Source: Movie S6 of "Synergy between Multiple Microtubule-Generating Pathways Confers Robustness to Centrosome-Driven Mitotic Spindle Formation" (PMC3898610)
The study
The authors film living syncytial Drosophila embryos, in which many nuclei divide together in a common cytoplasm. They disturb different sources of microtubules with mutations, injected interfering antibodies or cold treatment, and follow the spindles by spinning disc confocal microscopy.

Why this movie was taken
It tests Augmin, a protein complex known to help nucleate new microtubules from existing ones. Cycling embryos (not cold-treated) were injected with interfering antibodies against the Augmin subunit Dgt6. Panel A (left): Tubulin-GFP (green, microtubules) and Histone-RFP (red, chromatin). Panel B (right, grey): EB1-GFP, which marks growing microtubule plus ends. The panels show different embryos; no uninjected control is included. Images are maximum projections, five slices per stack, at 22 °C. The field of view of each panel is 72.56 µm across. The printed clock runs from 00:00 to 06:00, most likely min:s.

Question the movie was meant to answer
How do microtubules, spindles and chromosomes behave through mitosis when Augmin is disrupted?

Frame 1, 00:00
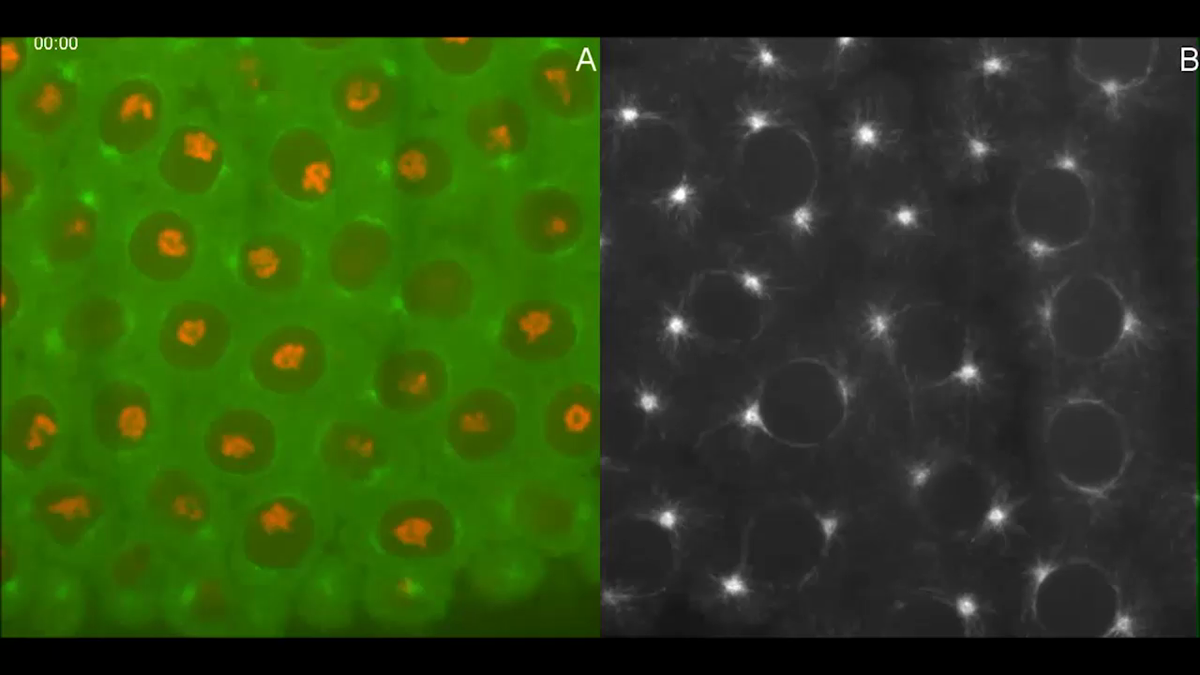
The early Drosophila embryo is a syncytium, so its nuclei share one cytoplasm and divide almost in step without separating into cells. Each nucleus normally enters mitosis with two centrosomes, which nucleate astral microtubules and, once the nuclear envelope becomes permeable, help build a spindle around the chromosomes. Other work shows that microtubules also arise near chromatin and, through Augmin, from the sides of existing microtubules: Augmin recruits γ-tubulin ring complexes, amplifying the spindle body and kinetochore fibres. Blocking Dgt6 asks what the remaining pathways can build, and whether chromosomes still align and segregate.

The nuclei are now in prophase, before envelope breakdown. They still exclude soluble tubulin and contain no EB1-labelled microtubules, so the nuclear barrier is holding. Many have centrosomes already at opposite sides, and EB1 concentrated in their asters shows plus ends growing outward, some curving along the nuclear surface. Centrosomal nucleation therefore persists after injection, though without a control its strength cannot be judged. Chromatin is condensed, but in many nuclei it sits in a compact clump well clear of the envelope; this may reflect the treatment or embryo condition, and cannot yet be attributed to Augmin loss, whose main test comes when microtubules enter the nuclear space.

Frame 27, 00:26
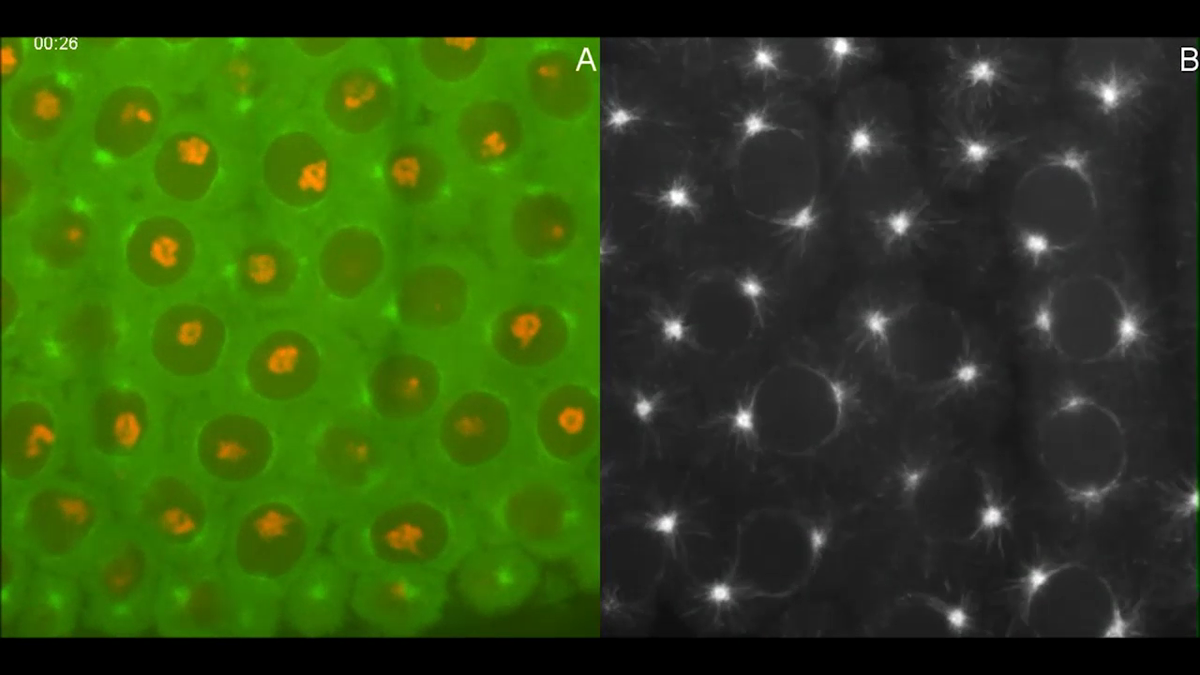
The embryos stay in prophase over these 26 seconds: the nuclear envelope is still a working barrier, so centrosomal microtubules remain outside the nuclei. Nuclei in one embryo still exclude soluble Tubulin-GFP, and those in the other still contain no EB1-labelled growing ends, so spindle assembly has not begun.

The asters are renewing themselves rather than clearly enlarging. Their EB1-labelled rays change direction and reach within seconds while the bright centre persists, as expected if plus ends keep growing, shrinking and being replaced from the centrosome. Where microtubules meet a nucleus, some still run along its surface. The centrosome pairs keep roughly the same spacing, probably held by envelope-bound motors such as dynein, which are not labelled here.

Chromatin remains condensed in the same compact clumps, so that odd arrangement is stable and precedes any contact with spindle microtubules. A spindle-assembly defect therefore cannot have caused it.

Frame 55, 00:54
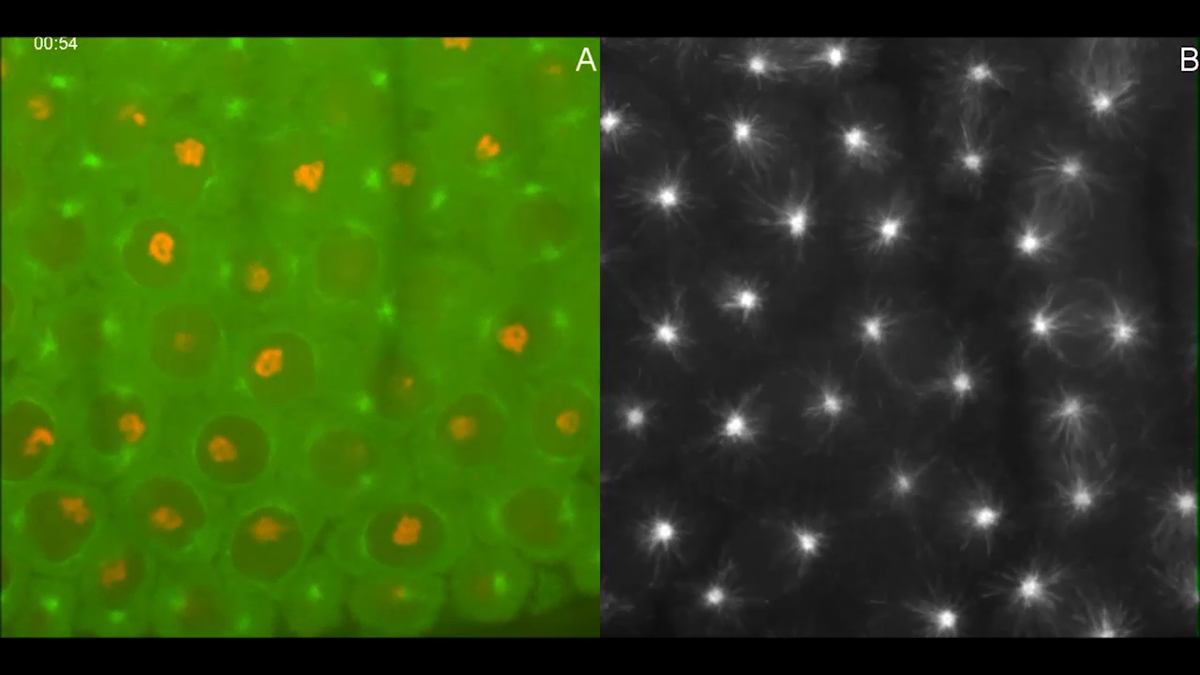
The nuclei are entering prometaphase: their envelopes become permeable, opening the nuclear space to tubulin and microtubules. In the Tubulin-GFP embryo this spreads as a wave. From about 00:44, nuclei toward one side lose their tubulin-poor interior within about 15 seconds, while those nearest the embryo edge still exclude tubulin. Such waves are usually credited to Cdk1 activation spreading through shared cytoplasm, although a mechanical signal has also been proposed (PMC3813724). The fly envelope is not necessarily gone, since it usually opens first near the centrosomes and its remnants surround the spindle.

The EB1 embryo also opens from one side. Its asters strengthen first: EB1 signal just around the poles rises by about 40% after 00:26, beginning while most nuclei are still closed, as expected from rising mitotic nucleation at centrosomes. Growing ends that had curved around nuclei then radiate straight, and between some centrosome pairs they fan into the former nuclear space from both poles, the first sign of spindle assembly. Centrosomes seem to supply most of these ends, with no clear separate source near chromatin. Sparse growth between other pairs may simply reflect timing, so an Augmin effect is not yet separable. Chromatin remains clumped, without a metaphase plate.

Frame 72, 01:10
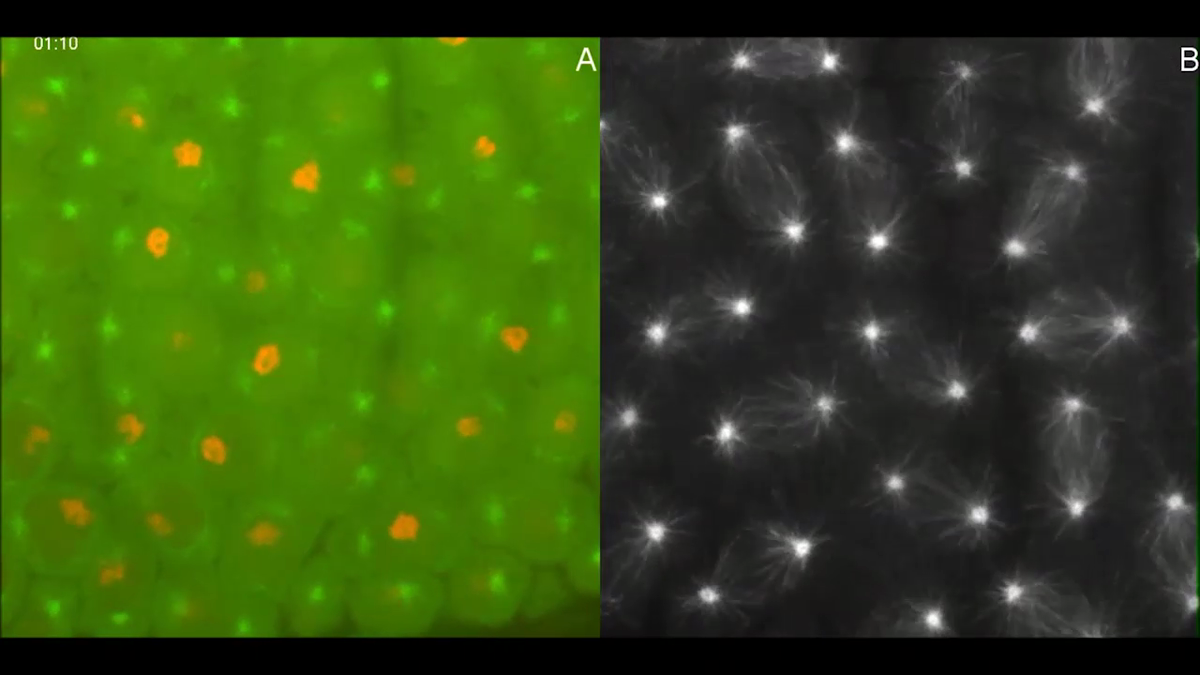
The nuclei are turning separate asters into bipolar spindles, as microtubules from paired centrosomes now grow into the opened nuclear space. In the EB1 embryo, centrosome pairs that were unlinked at 00:54 become joined by EB1-labelled rays over about 15 seconds. The poles also start to move apart: their spacing, steady near 11.2 µm through prophase, reaches about 12.2 µm, with most of the early-opening nuclei leading. Elongation therefore begins as the barrier fails, probably because motors can now slide microtubules from opposite poles. One late nucleus still deflects growing ends along its surface until about 01:00, then fills with a faint EB1 haze, which fits local barrier loss as the trigger.

Most growing ends trace back to the poles and bow around the spindle's sides, leaving the middle sparse. That pattern is what centrosomal nucleation with weak amplification inside the spindle would give, but early prometaphase could look similar, and the haze may include ends of non-centrosomal origin.

In the Tubulin-GFP embryo, the permeability wave has nearly reached the edge, with only a few nuclei still faintly tubulin-poor. Asters remain its main microtubule structures. The chromatin clumps tighten by roughly a tenth in area, perhaps through further condensation, rather than spreading or aligning.

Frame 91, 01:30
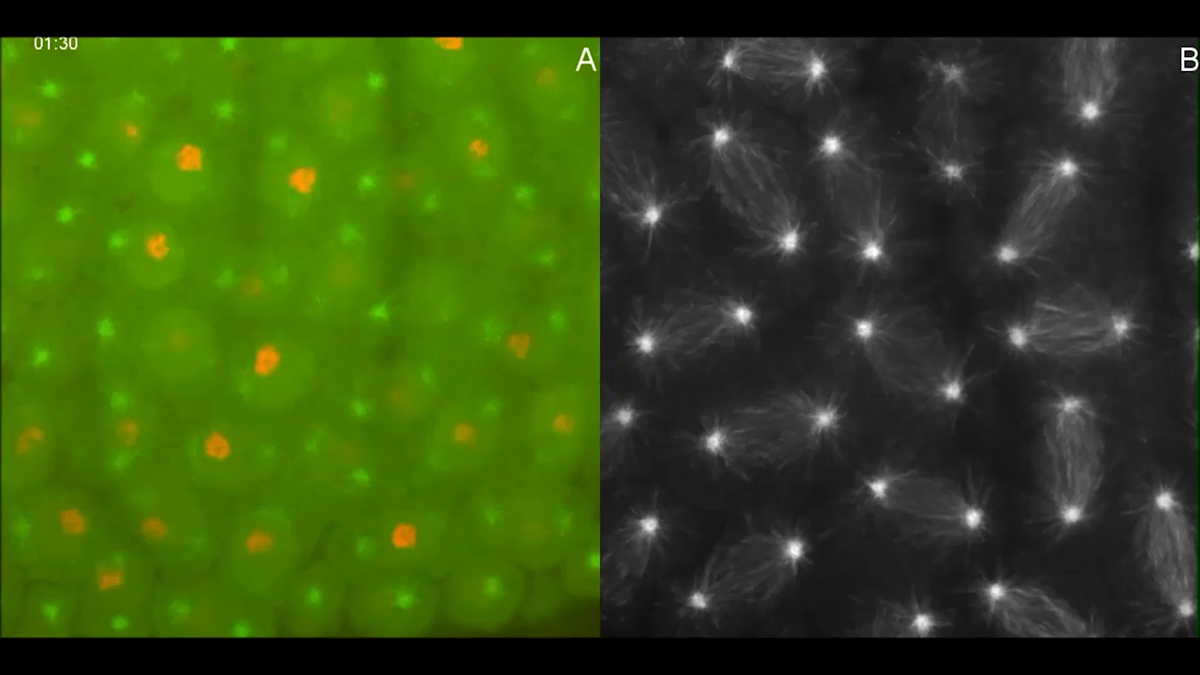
The nuclei in the EB1 embryo are now in prometaphase proper, with the late-opening ones catching up: almost every fully visible centrosome pair is joined by a lens-shaped spindle. EB1-labelled streaks now run through the spindle middle as well as along its curved sides, so the sparse middle noted at 01:10 was at least partly a matter of timing. The spindles gain length as well as growing ends: pole spacing rises from about 12.2 to 13.1 µm in 20 seconds, and every well-followed pair lengthens. Outward sliding of overlapping microtubules by kinesin-5 probably drives this, with pulling on the asters a possible helper. Many of the growing ends could have come in from the centrosomes. Ends born near chromatin, or through residual Augmin, cannot be excluded.

In the Tubulin-GFP embryo, the last edge nuclei lose their tubulin-poor interiors, and several nuclear regions become diffuse discs richer in tubulin than the surrounding cytoplasm, by about 5–10% in total signal. Equilibration alone would not do this. In other fly cells, tubulin gathers inside the remnant spindle envelope, which probably helps polymerization there. Yet few distinct spindle fibres are visible, and the chromatin remains clumped without a plate.

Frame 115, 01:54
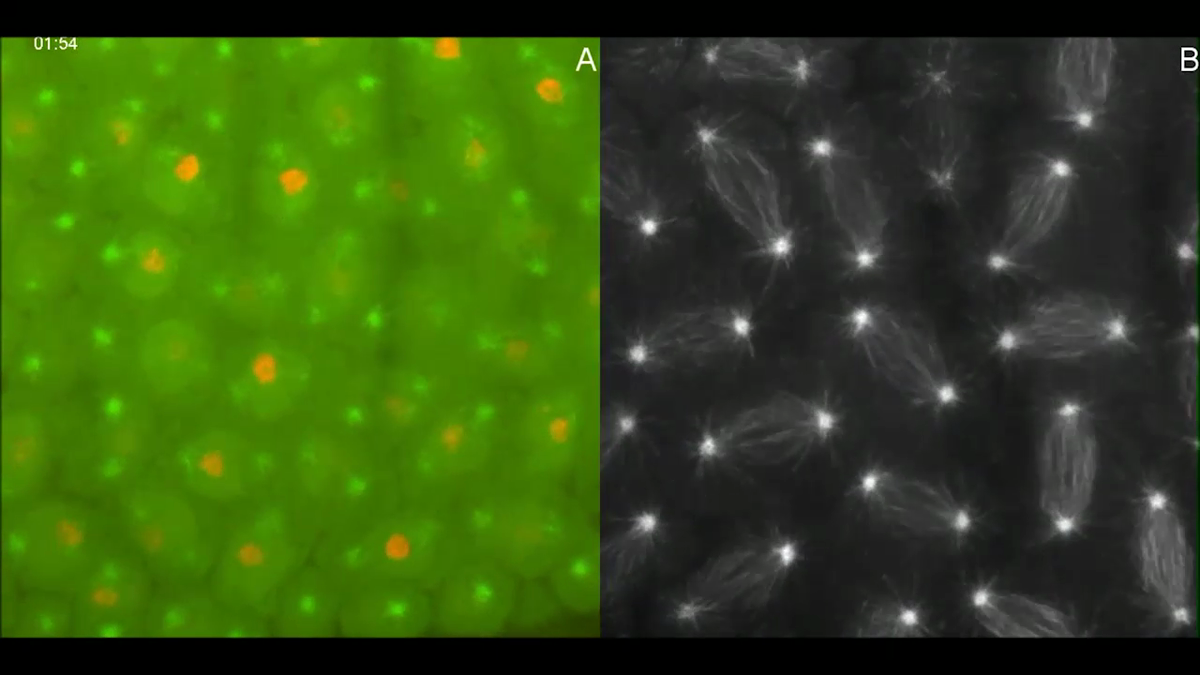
The spindles in the EB1 embryo are maturing through prometaphase: they keep lengthening, now more slowly, while the middle of the spindle gains growing ends and gathers them into more distinct tracks. Pole pairs move apart by about 5%, from roughly 13.1 to 13.8 µm, and EB1 signal in the spindle middle rises by about 15%. In other work, such prometaphase elongation reflects kinesin-5 sliding antiparallel microtubules apart, aided by dynein pulling on asters; either could act here. Growing ends following neighbouring microtubules, or crosslinking into bundles, would produce the discrete streaks. The spindle body is still thin for its asters: it carries about 15% of the EB1 brightness of its poles, against about 40–50% once spindles are mature in an undisturbed embryo of the same study. Weak amplification inside the spindle fits this, although only one embryo of each kind is compared and display settings may differ. Bipolarity evidently withstands the injection.

In the Tubulin-GFP embryo, assembly still looks less advanced. Tubulin-rich discs persist, and only short tufts project from some centrosomes toward them, with no clear fibres reaching the chromatin. The clumps tighten a little further without forming a plate. Some also dim, probably by leaving the imaged slices, so that is not evidence of decondensation.

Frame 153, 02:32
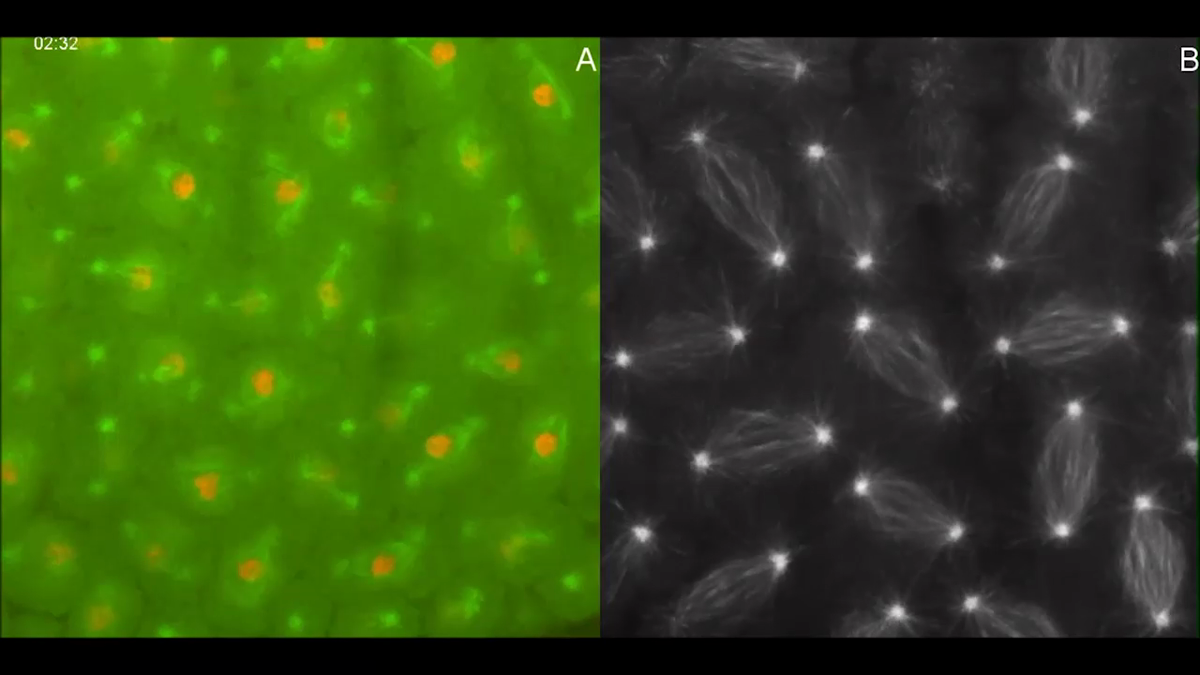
The nuclei in the Tubulin-GFP embryo are now beginning spindle assembly in earnest, as the tubulin-rich discs give way to microtubule bundles. From about 02:06, tubulin brightens beside or partly around the chromatin, and by 02:32 thicker fibres join several clumps to a centrosome, often more clearly on one side. This comes a minute or more after the nuclei opened, whereas in an undisturbed embryo of the same study dense tubulin spindles form within about half a minute. Fly spermatocytes lacking an Augmin subunit likewise build spindles late, with slow kinetochore fibres (PMC4042853). Centrosomal microtubules captured by chromosomes could produce these links, as could microtubules born near chromatin and drawn poleward, since bright patches against some clumps have no obvious link to an aster. The nuclear space's tubulin store probably feeds this growth. Chromatin remains in rounded clumps rather than plates, so contact has not yet brought visible alignment.

The spindles in the EB1 embryo elongate by roughly another 5%, to about 14.5 µm, without anaphase-like separation. Outward sliding therefore probably still slightly exceeds inward pull. Growing ends keep turning over along discrete, bowed tracks with gaps between them. The undisturbed embryo fills its spindle bodies densely within a minute of entry, which strengthens the case for weak internal amplification here.

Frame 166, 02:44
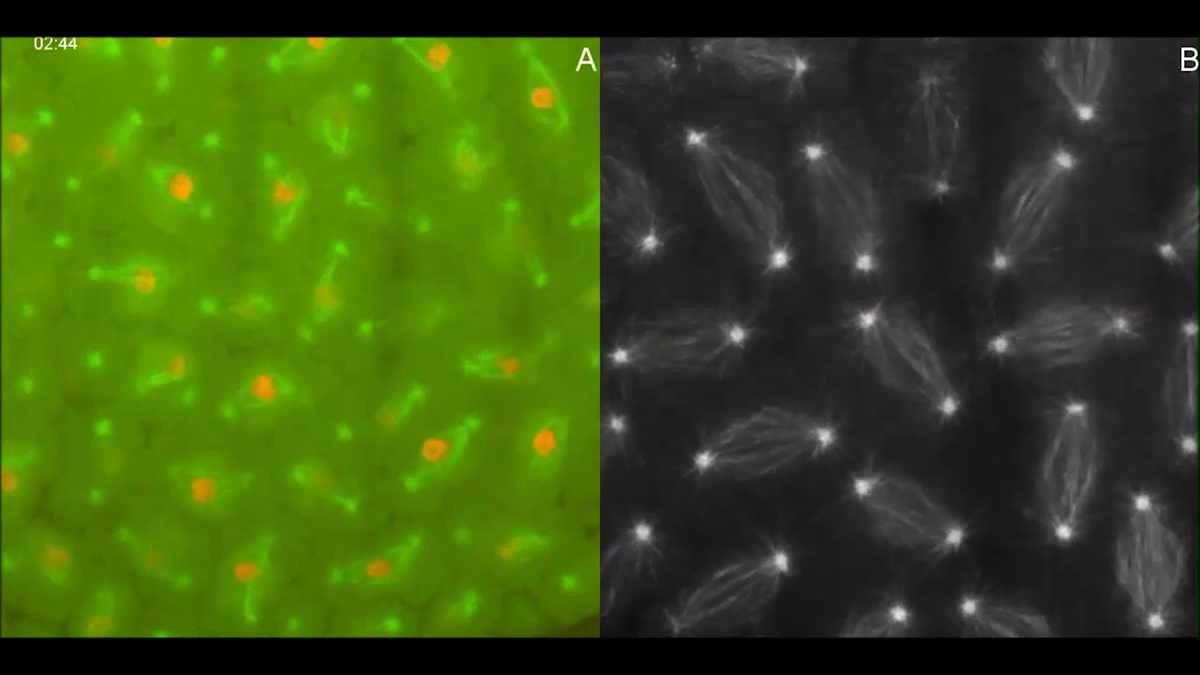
The spindles in the EB1 embryo have nearly stopped elongating: most pole pairs stay within a few percent of their 02:32 spacing, at about 14.5 µm. Outward sliding and inward pull are probably approaching balance, as at the metaphase steady length known from other fly spindles, though chromatin is unlabelled here, so alignment cannot be judged. Growing ends still turn over between these steady poles. Several spindles gather them into fewer tracks, and one slims and opens a clear central gap, so bundling seems to continue without the interior filling in.

In the Tubulin-GFP embryo, the haze around several chromatin clumps gives way to sharper fibres, probably as tubulin is incorporated and microtubules bundle. Some fibres now arch past the chromatin, while others link it mainly to one centrosome. Several clumps therefore sit beside or at the end of a fibre bundle. That suggests unbalanced attachment, though kinetochores are not visible, and no plate has formed.

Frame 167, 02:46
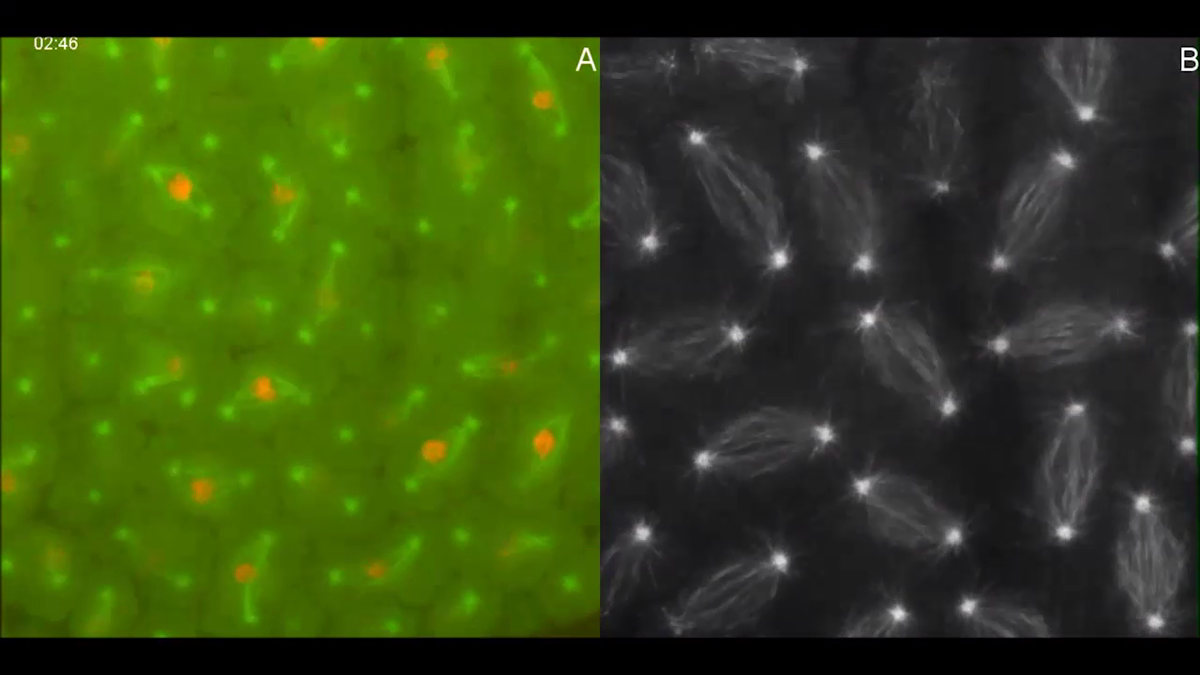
The spindles in the Tubulin-GFP embryo prove to be more bipolar than they looked at 02:44. Several chromatin clumps that seemed tied mainly to one centrosome now have fibres running toward both. Because many chromatin and microtubule signals dim while some centrosomes sharpen within two seconds, a shift in the imaged depth probably exposed these links, rather than a burst of growth. This weakens the earlier reading of unbalanced attachment for those nuclei: part of their spindle probably lay outside the imaged slices.

Other clumps still sit off to one side of a fibre bundle, or nearer one pole, so poor centring remains plausible for them. The chromatin stays compact and forms no plate, although kinetochore attachments cannot be seen.

The EB1 embryo holds its pole spacing while individual growing ends change, too short an interval to reveal a new phase.

